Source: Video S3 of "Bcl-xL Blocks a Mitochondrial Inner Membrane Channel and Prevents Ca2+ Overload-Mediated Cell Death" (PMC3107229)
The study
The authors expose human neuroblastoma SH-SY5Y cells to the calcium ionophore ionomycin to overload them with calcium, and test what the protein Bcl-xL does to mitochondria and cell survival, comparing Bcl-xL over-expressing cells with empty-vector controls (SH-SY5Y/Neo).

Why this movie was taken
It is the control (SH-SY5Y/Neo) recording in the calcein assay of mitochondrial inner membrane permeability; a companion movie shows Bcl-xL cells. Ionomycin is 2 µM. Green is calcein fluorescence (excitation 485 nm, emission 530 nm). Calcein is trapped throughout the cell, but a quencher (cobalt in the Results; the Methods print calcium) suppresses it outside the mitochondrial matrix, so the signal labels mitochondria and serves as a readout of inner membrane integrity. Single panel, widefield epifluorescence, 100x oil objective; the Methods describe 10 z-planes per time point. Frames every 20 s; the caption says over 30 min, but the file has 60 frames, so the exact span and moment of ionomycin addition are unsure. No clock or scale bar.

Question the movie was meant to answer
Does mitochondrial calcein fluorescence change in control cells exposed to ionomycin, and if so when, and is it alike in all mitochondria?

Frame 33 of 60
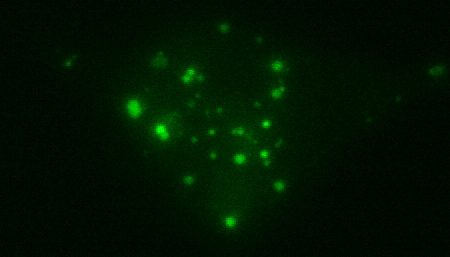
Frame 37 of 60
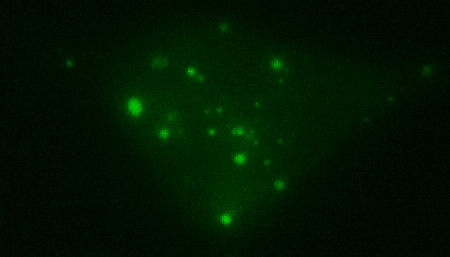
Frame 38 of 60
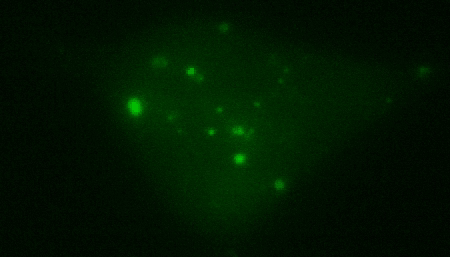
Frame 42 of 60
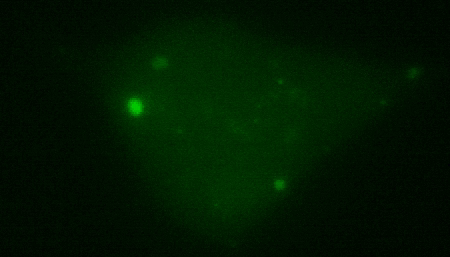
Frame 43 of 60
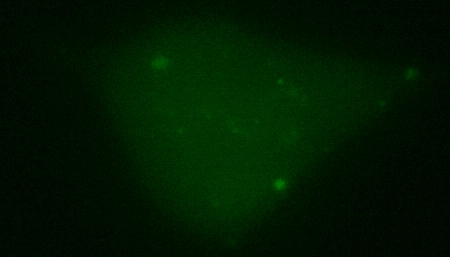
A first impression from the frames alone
Bodies empty into a cytosol that then glows, as calcein-filled lysosomes would if they ruptured. The frames show sparse, round, well separated bodies that vanish in one step while the cytosol brightens and stays bright. In a cobalt-quenched calcein assay, dye leaving the matrix should meet cobalt and go dark. A change from puncta to diffuse signal is also the usual sign of endosomal or lysosomal membrane permeabilisation. The background assumes every body is a mitochondrion, but no marker shows this, and the bodies do not resemble the tubular network in the companion membrane-potential recording. Some or many could be lysosomes breached by calcium overload (for example through calpain) or by light acting on concentrated dye. Fragmented mitochondria remain possible, so this is an inference.

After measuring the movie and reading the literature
Bodies emptying their dye light up the cell
In one calcium-overloaded neuroblastoma cell, about 33 round dye-filled bodies emptied abruptly at different moments, and the whole cell brightened in step with those losses and stayed bright instead of going dark; no test in the movies tells whether the bodies are mitochondria or lysosomes.

What would decide the interpretation is missing: no matrix or lysosome marker, no cyclosporin A, no calpain inhibitor, no light-only control. What follows is one cell.

The observation holds. Thirty-three tracked round bodies emptied between frames 32 and 47, and 23 of 25 judged did so within a single frame. The cytosol, read where no body passes, went from about 11 to 28 and stayed near 24 at the end. Across 16 frame steps the rise followed body loss (r=0.73, p=0.0014; 0.64 after removing the trend; 0.80 without the two largest rises). When the largest body vanished after frame 42 the whole cell brightened. A small rise, about 1 level of 17, came before the first tracked loss and is unexplained.

Did the cell gain more light than the bodies lost? If grey levels are linear, total light rose 40%, with 12 of 14 steps positive but only 5 beyond flicker. At gamma 0.45 only 6 of 14 were positive and the total fell 5%. Dequenching is thus plausible, not shown. What stands is simpler: released calcein was not darkened, as a cobalt-filled cytosol should do.

Are these lysosomes? The bodies are round from the start (0 of 24 elongated; Fig 6a), unlike the tubular TMRM network in another cell. In the Bcl-xL movie most glow precedes the loss of round bodies, so another source may exist, though its grey scale varies. But roundness has an ordinary cause: over 100 nM calcein-AM fragmented fibroblast mitochondria within minutes, and ionophore made balls that lost calcein at once (PMC4879635). This study loaded 1 uM. Bcl-xL delay and ABT-737 acceleration favour mitochondria without proving it. Loss order ignores brightness, which gives light damage no support. Cobalt carried by an ionophore, known for A23187, may add to the glow but does not explain step-locked rises.

The paper plots stepwise asynchronous loss (Fig 6e) and shows the glow (Fig 6c, 6d). The passages read do not discuss it. Figs 5, 6, 9 and S1 were viewed.

I judge rounded mitochondria 65%, lysosomes for most bodies 20%. The new part is narrow: in one recording, emptying and a persistent cytosolic glow are coupled step by step.

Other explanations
1. Endolysosomes breached by calcium overload: about 20% for most bodies, about 30% for at least some. For: round and separate already in frame 1 (0 of 24 elongated), and in Fig 6a labelled time 0; in S4 glow precedes loss of the round bodies, as if another pool opened first; calpain-mediated lysosomal permeabilisation is known in neurons (PMC5520945). Against: no marker; Bcl-xL and ABT-737 effects; rounding by calcein loading. The light balance does not discriminate, since any concentrated compartment could dequench.

2. Light-driven rupture of dye-rich organelles: about 10%, with either identity. For: some 31 exposures before the first loss. Against: brighter bodies did not go first (p=0.41); the Bcl-xL cell keeps many bodies under the same stated imaging. No light-only control.

3. Ionophore or calcium changing cytosolic quenching independently of bodies: about 5% as the main cause in S3, likelier in S4. For: small pre-rise in S3, early glow in S4, cobalt carried by A23187 (PMC5487341). Against: the S3 rise follows body loss step by step; ionomycin had no calcein effect in that study.

4. Artefact of focus, lamp, gain or splice: under 2% for the coupling. For the excess of light over loss, a non-linear display is a live rival.

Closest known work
Nearest, opened: PMC4879635. Same: cobalt-calcein with an ionophore, balls that lose calcein at once, read as permeability transition; warning that over 100 nM calcein-AM fragments mitochondria. Differs: calcimycin, fibroblasts, 50 nM loading. Left as new here: only the step-by-step coupling of body loss to a persistent cytosolic rise, in 1 cell.

PMC5487341 (opened): ionophore artefact in calcein-cobalt through cobalt transport by A23187; ionomycin without effect. Differs: cardiomyocytes, no single-body steps.

PMC5520945 (opened): calpain cleaves LAMP2 and permeabilises lysosomes in neurons; no ionophore or cobalt-calcein.

PMC8395297 (search only; not opened): calcein release from mitochondria of permeabilised cells.

Nine searches gave no paper showing that puncta in this assay are lysosomes. Closed-access work was not reachable.

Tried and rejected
I first claimed that release yields more light than was lost, robust to display gamma, from one event. Counting all 14 loss steps withdrew that: 5 exceed 2 sd with a linear display, and total light falls 5% at gamma 0.45. A puncta/diffuse split gave slope 2.5 but its terms share an estimator, so a fixed body-free region replaced it. Brightness-ordered loss was sought and not found. S4 light bookkeeping was abandoned. Two scripts failed and were redone.

